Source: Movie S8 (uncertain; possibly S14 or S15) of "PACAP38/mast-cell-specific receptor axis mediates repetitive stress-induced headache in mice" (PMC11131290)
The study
The authors expose male mice to repeated restraint stress (1 h/day, 3 days) or inject PACAP38 into the dura mater, and test whether the mast cell receptor MrgprB2 affects headache-like behaviour and trigeminal ganglion neurons, comparing wild-type and MrgprB2 knock-out mice.

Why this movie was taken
It belongs to a set imaging the surgically exposed, intact trigeminal ganglion in live, anaesthetised mice. Nearly all primary sensory neurons express the calcium indicator GCaMP3 (Pirt-GCaMP3; green, brighter when calcium rises). A 0.4 g von Frey filament is probably applied to facial skin, after four baseline imaging cycles. The mouse is probably wild-type and stressed, but could be PACAP38-injected, wild-type or knock-out. Single panel, 5x objective, 15 frames; the methods give about 4.5 to 8.79 s per frame. No clock, scale bar or stimulus mark is visible in the frames supplied.

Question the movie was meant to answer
Do ganglion neurons change their calcium signal around a mechanical stimulus to the face, and if so which, how many and when?

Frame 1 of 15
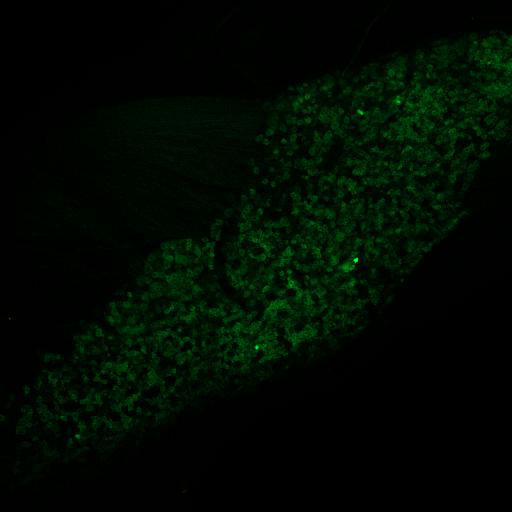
The trigeminal ganglion holds the cell bodies of the sensory neurons that serve the face and, through some of them, the dura. Each pseudounipolar neuron sends one axon branch to the periphery and another to the brainstem. Touch opens mechanically gated channels at the skin ending, and the resulting spikes can also enter the soma, where voltage-gated channels admit calcium and GCaMP3 brightens. Here hundreds of somata pack the ganglion, many appearing as dim rings because the indicator is largely kept out of the nucleus. The faint striated fan beside them is an axon bundle, with dark gaps probably marking vessels, fibre tracts or poorly labelled cells.

The experiment asks which neurons a facial filament recruits. In the wider study, the suspicion is that stress-released PACAP38 acts through MrgprB2 on dural mast cells, whose mediators would sensitise these afferents.

The ganglion now looks mostly quiet, consistent with the presumed baseline: most somata share a low resting signal, and only a few small spots stand out, the strongest mid-ganglion beside a softer glowing patch. These could be spontaneously firing neurons, injured calcium-loaded cells or autofluorescent material. One frame cannot separate them; a spot that flickers would favour activity, whereas a constant one would not.

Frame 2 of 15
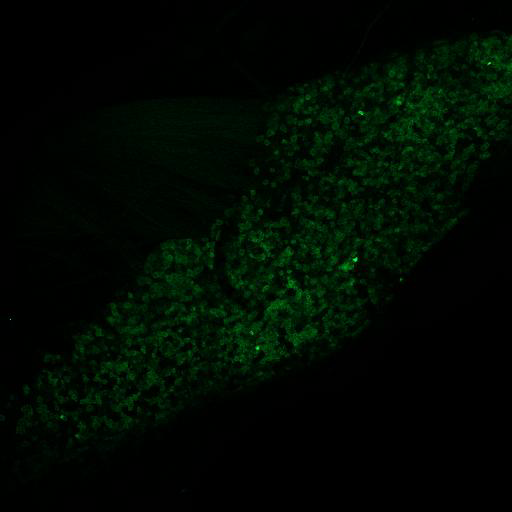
The ganglion remains at rest across this interval of roughly 4.5 to 9 s: no group of somata brightens together, as expected if this is still baseline and the filament has not touched the face.

The strongest mid-ganglion spot, its soft neighbouring patch and the spot nearer the ganglion's lower margin all persist. GCaMP3 signals from a brief spike burst usually fade within seconds, so persistence leans toward chronically calcium-loaded cells or autofluorescent material, although repeated firing could also sustain them.

A few new points appear, scattered from one end of the ganglion to the other, including one at its margin. At the upper end a faint mark already present in frame 1 about doubles into a compact bright point. These points are narrower than a typical soma ring, so I would not yet count them as active neurons, though some could be part of a small cell. Many soma outlines are also slightly crisper, so a small focus shift could have revealed some of them without any calcium change.

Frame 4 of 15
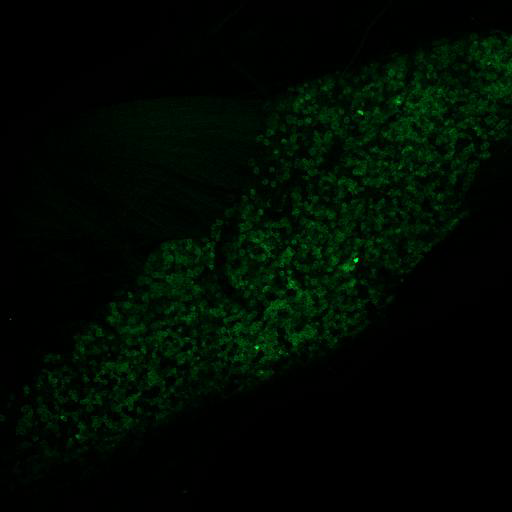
The ganglion stays at rest through the last of the four baseline cycles: no cluster of somata rises above its neighbours. This gives the resting level, and the background flicker, against which any response to the filament can be judged.

The strongest mid-ganglion spot and the one nearer the lower margin have now held through every frame, at least 13 to 26 s. That is longer than a single spike burst would usually sustain GCaMP3, so a lasting calcium load, tonic firing or autofluorescent material all remain open.

The small points behave differently from one another. Those at the ganglion's margin and upper end fade over two cycles, whereas the one at the far end dips in frame 3 and partly returns in frame 4, so unstimulated structures here can flash from cycle to cycle. A faint point near the lower edge sits in a strip of tissue that has been brightening since frame 1, as if it were coming into focus. Small tissue movement probably explains part of this turnover; brief spontaneous calcium events are possible but unproven.

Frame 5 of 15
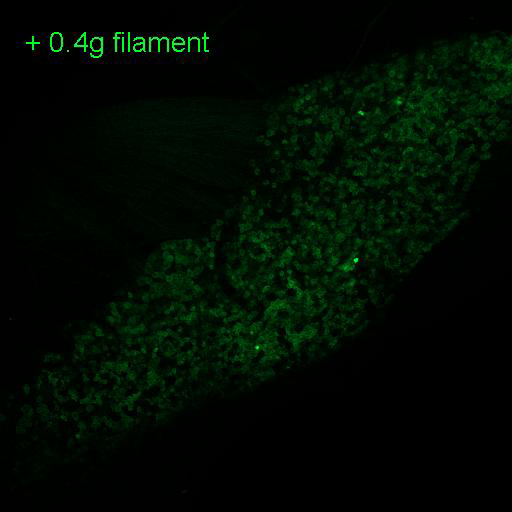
The filament is now marked as applied, and at most one neuron answers: a small point between somata in the lower half of the ganglion, toward its far end, about doubles at its core. It was not visible in any baseline frame. It is narrower than a typical soma ring but as wide as the points that capsaicin lights in a sister recording of this same ganglion, so it could be a small-diameter neuron driven by touch. Baseline points flashed as strongly, though they were narrower, so its timing alone does not prove a response. No cluster of somata rises, and the faint softening of cell outlines across the tissue runs the wrong way for recruitment.

So sparse a result is plausible. A 0.4 g touch deforms a small patch of skin and probably drives few afferents. In dorsal root ganglia imaged in live mice, GCaMP3 did report brush and von Frey stimuli in single neurons (PMC5106201), but a burst of very few spikes could still be missed at this lower magnification and slow cycle.

The strongest mid-ganglion spot and the one nearer the lower margin carry on unchanged, so touch does not visibly modulate them. The tiny points at the far end and the upper end fade, within the flicker already seen at baseline.

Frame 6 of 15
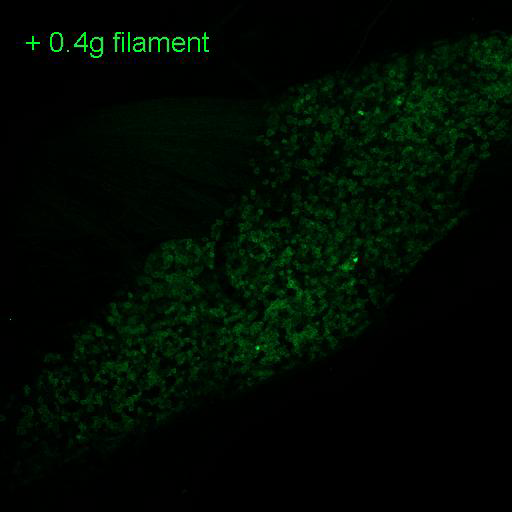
The one candidate responder is back at its resting level a full imaging cycle into the filament period, and no other soma or cluster of somata rises beyond the baseline flicker. If the frame 5 point was a neuron, its calcium rose and cleared within one cycle, roughly 4.5 to 9 s, as expected of a rapidly adapting fibre that fires a few spikes at contact and then falls silent. A slowly adapting afferent firing throughout a held touch should have stayed bright, and none is seen.

This weakens the idea that frame 5 missed other responders only because the scan passed them before contact, at least for responses lasting several seconds. Afferents whose threshold was not reached, or responders below the imaged surface, would also stay dark, so the result does not show that the skin endings were silent.

The strongest mid-ganglion spot dims by about a seventh while its soft neighbour holds steady. It has dipped by a similar amount at baseline, so this need not be an effect of touch. The spot nearer the lower margin is little changed.

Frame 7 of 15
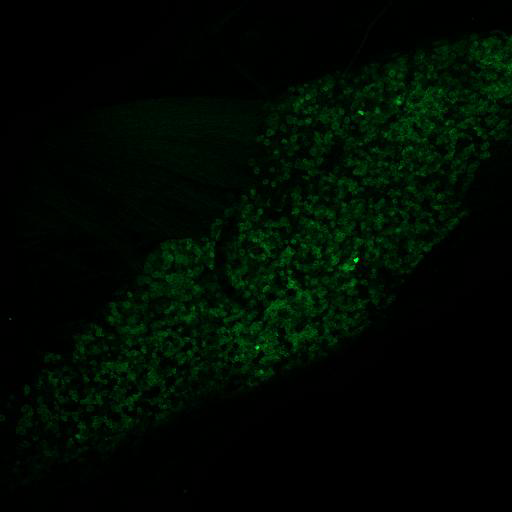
The ganglion returns to rest as the filament label disappears, so touch has probably ended after two imaging cycles, roughly 9 to 18 s, although the label might mark only its onset. No group of somata brightens sharply. If the filament has been lifted, there is no convincing off-response, nor the delayed or lingering firing (afterdischarge) that sensitised nociceptors can show in other preparations. Signal lifts by a few per cent across the tissue, most along the flank beyond the strongest spot, where several somata rise together as they did in baseline frames 1 and 4; that fits focus drift better than recruitment.

The clearest local change is a point at the lower edge, which rises by about two thirds. It flashed in the same place in baseline frame 4, within a strip of tissue that has been growing brighter since the movie began, so it cannot be credited to touch or release, though intermittent firing is possible.

The strongest mid-ganglion spot regains the brightness it lost in the last frame, while its soft neighbour and the spot nearer the lower margin persist. Brief firing below GCaMP3's detection limit, or activity in cells out of focus, remains possible.

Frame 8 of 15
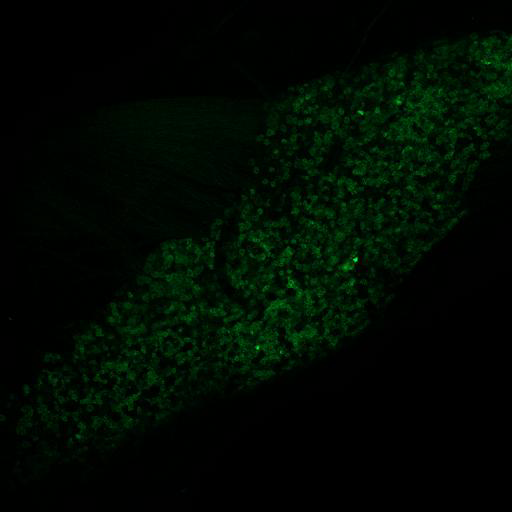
The ganglion remains at rest one cycle after the filament label disappeared: no soma or cluster of somata rises above its neighbours. A late response, such as afterdischarge or slow calcium entry driven by mediators around the cells, should show as somata that brighten and stay bright, and none do so yet.

The strongest mid-ganglion spot, fuller in the last frame, has shrunk back, and the point at the lower edge has faded. Neither change grew or lasted, which supports reading them as flicker. The spot nearer the lower margin persists, slightly dimmer, with a faint speck beside it that was also visible late in baseline.

A short bright streak shows among the somata at the ganglion's upper end. This is a return: the same place held a bright point in frames 2 and 3, before any touch, and was dim in frames 5 and 6. It is thinner than a cell body and fills no soma ring, so it could be part of one neuron's rim, a stretch of axon or a structure moved into focus. Because it came and went at baseline, it is not a good candidate for a delayed response.

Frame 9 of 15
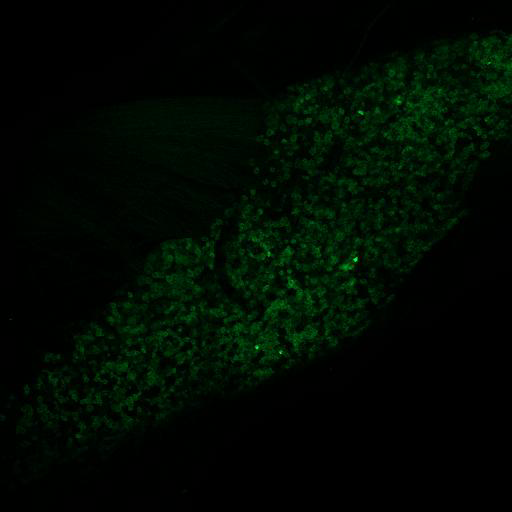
The ganglion stays at rest two cycles after the filament label disappeared: no cluster of somata brightens and nothing from the last frame has spread through a soma. The streak at the upper end draws in to a compact point of similar brightness. A structure that lasts from cycle to cycle without filling a cell fits movement in and out of focus, or a repeatedly active axon or rim, better than one decaying calcium transient.

The speck beside the spot near the lower margin brightens strongly, as it did more weakly in baseline frames 3 and 4. Two further points appear for the first time, one in the mid-ganglion away from the strongest spot and a fainter one toward the upper end. Both are as wide as the candidate in frame 5, so they could be small neurons firing spontaneously. Their appearance with no new stimulus marked means that a single-cycle flash of this size is not specific to touch.

The strongest spot and its soft neighbour persist. The lack of lasting, whole-soma brightening weakens the case for prolonged afterdischarge in the imaged cells, though weak or deeper firing would escape detection.

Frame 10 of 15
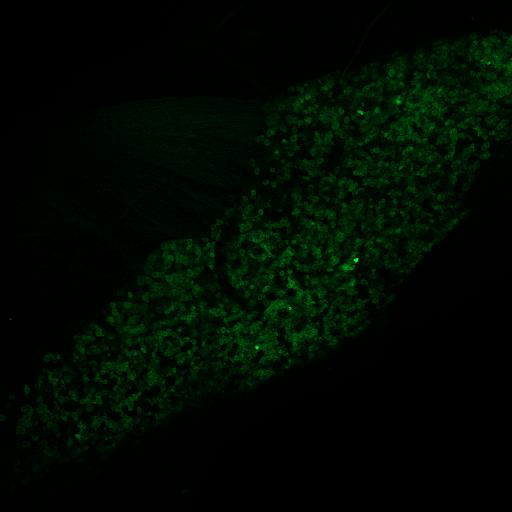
The ganglion remains at rest three cycles, roughly 13 to 26 s, after the filament label disappeared, with no soma filling with signal and no group rising together. Slow sensitisation by mast cell mediators could still be under way, since it would change how readily these neurons fire without necessarily raising resting calcium.

The small points keep turning over: the speck beside the lower-margin spot and the mid-ganglion point from the last frame are both lost, while a new one appears at the edge of a cluster of somata. The new one is narrower than a cell body and has no ring, and the turnover resembles that at baseline, so touch need not be the cause. Many soma rings look crisper again, which favours focus shifts, although brief calcium events in small cells or thin processes remain possible. The point at the upper end stays visible.

The strongest spot looks slightly brighter, within its earlier range, and its soft neighbour and the lower-margin spot persist.

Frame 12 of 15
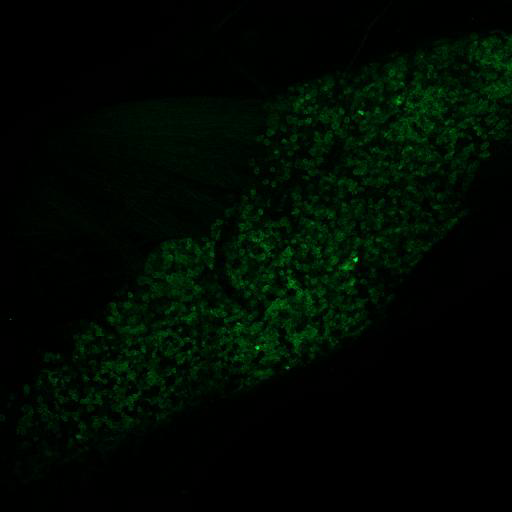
The ganglion stays at rest five cycles, roughly 22 to 44 s, after the filament label disappeared: no soma fills with signal and no group of neighbours rises together. Any calcium load from touch-evoked firing has probably been cleared by now through pumps and mitochondrial uptake, so these late frames mainly argue against sustained afterdischarge in the imaged cells. They cannot reveal whether a brief response came and went between scans.

The point at the edge of the soma cluster is gone within one cycle. The point at the upper end brightens in frame 11 and is lost in frame 12, just as it was lost in frames 5 and 6, so it switches on and off whether or not the face is touched. A new point appears at the ganglion's lower margin, where the tissue has been coming gradually into view. Soma outlines soften again, favouring movement, though intermittent firing is possible. The strongest spot is slightly smaller, while its soft neighbour, the lower-margin spot and two modest spots toward the upper end hold nearly steady, unlike a brief calcium transient.

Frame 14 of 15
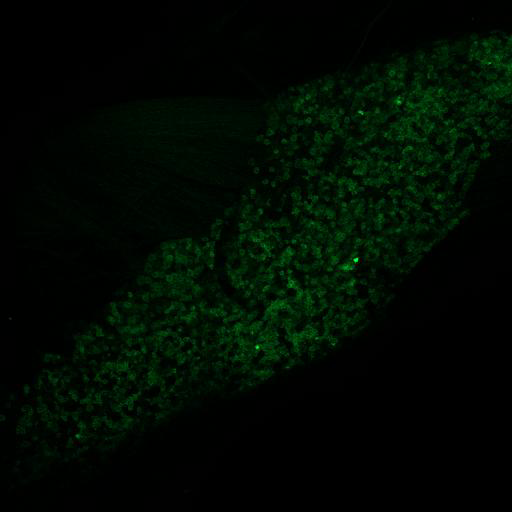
The ganglion shows no delayed recruitment seven cycles, roughly 32 to 62 s, after the filament label disappeared, although several somata along the flank beyond the strongest spot brighten together in frame 14, one by about two thirds across most of a cell body. The same somata rose and fell with the whole field in frames 1, 4, 7 and 8, and rings elsewhere look crisper at the same time. A change shared this way, before and after touch, fits tissue moving through the focal plane better than firing.

At the upper end, the point lost in frame 12 returns in frame 13 and stays in frame 14, with no new stimulus marked. The speck beside the lower-margin spot flashes in frame 13 and fades in frame 14, its third bout after those late in baseline and in frame 9. Repeated bouts fit intermittent firing or repeated movement through focus, and neither is tied to touch. Another point emerges at the lower margin, and a small spot at the far end looks slightly stronger, within earlier flicker.

The strongest spot, its soft neighbour and the lower-margin spot persist.

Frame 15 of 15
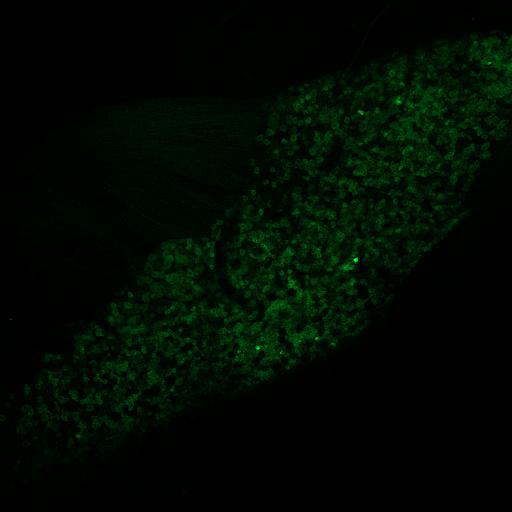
The ganglion ends the movie much as it began, at rest: eight cycles, roughly 36 to 70 s, after the filament label disappeared, no new soma fills convincingly with signal and the somata that lifted in the last frame fall back, as a focus shift would make them do.

Near the lower margin, a small point strengthens for a second cycle and the speck beside the persistent spot flares again, while the far-end spot dims. The margin tissue has brightened gradually since before touch, so points gathering there probably reflect tissue settling into focus, with intermittent firing not excluded. The upper-end point is unchanged. The strongest spot and its soft neighbour have lasted throughout, showing no link to touch.

Taking the label in frames 5 and 6 as the stimulus period, the answer is one possible responder, the single-cycle point in frame 5, and no clear recruitment beyond it. Few afferents, brief firing below GCaMP3's detection limit or deeper responders could explain this. With treatment and genotype uncertain, this sparse result cannot be credited to MrgprB2 loss, nor does it rule out sensitisation.

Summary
The trigeminal ganglion relays facial touch to the brainstem. Skin endings convert force into spikes, which can also invade the soma and open voltage-gated calcium channels, brightening GCaMP3. Hundreds of somata are visible here beside a faint axon fan.

During baseline (frames 1–4, the first 13–26 s), the somata hold a low resting signal while a few small points flash. The filament label appears in frames 5 and 6, starting 18–35 s into the movie. One small point about doubles in frame 5 and is gone in frame 6; no group of somata rises. From frame 7 (27–53 s) to frame 15 (63–123 s), there is no convincing off-response, afterdischarge or lasting calcium rise.

Two strong spots, one mid-ganglion and one nearer the lower margin, persist throughout, so touch did not cause them. Other points come and go before and after touch. Several somata on one flank brighten and dim with the whole field, and the lower margin brightens gradually from frame 1, so tissue movement contributes.

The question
At most one imaged neuron responds to the 0.4 g touch: the point in frame 5, toward the far end of the ganglion, lasting one cycle (under about 9–18 s). It is a candidate, not a proven responder, because points of similar width flash in frame 9 with no new stimulus marked.

A sister recording (Supplementary Material 8) shows the same ganglion, cell for cell, in nearly the same focal plane. When its capsaicin label is on, about a dozen points of the candidate's width rise within three frames, far more than at its baseline. Responses in this layer can therefore be seen, and the filament frames show no comparable excess over baseline flicker.

The movie answers the question partly. It argues against strong, widespread or lasting recruitment in the imaged layer. It cannot exclude a few weak responders, very brief bursts or deeper cells. The exact contact time and site are unmarked, and with treatment and genotype uncertain it says nothing about MrgprB2.

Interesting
1. The two strong spots probably differ in kind. The lower-margin spot is equally bright in the capsaicin recording, whereas the mid-ganglion spot and its soft neighbour are absent there although the surrounding somata match. Fixed autofluorescence therefore explains the mid-ganglion pair poorly; a reversible calcium load or tonic firing is likelier. I am confident of the difference, not of its cause or of which recording came first. A local sodium-channel blocker would test firing, and a viability dye injury.

2. A small point or streak at the upper end is bright in frames 2–3, dim in frames 5–6, returns in frames 8–11, vanishes in frame 12 and is back in frames 13–15. It might be an intermittently active axon or soma rim, or a structure moving through focus. That it switches is clear; neuronal activity is not. Faster volumetric imaging with a calcium-insensitive marker would separate the two.

3. The frame 5 candidate shows how thin the evidence from one touch is: its timing fits a rapidly adapting afferent, but chance fits too. Confidence that it is touch-driven is low. Repeating the filament at the same skin site and asking whether the same cell flashes each time would settle it.

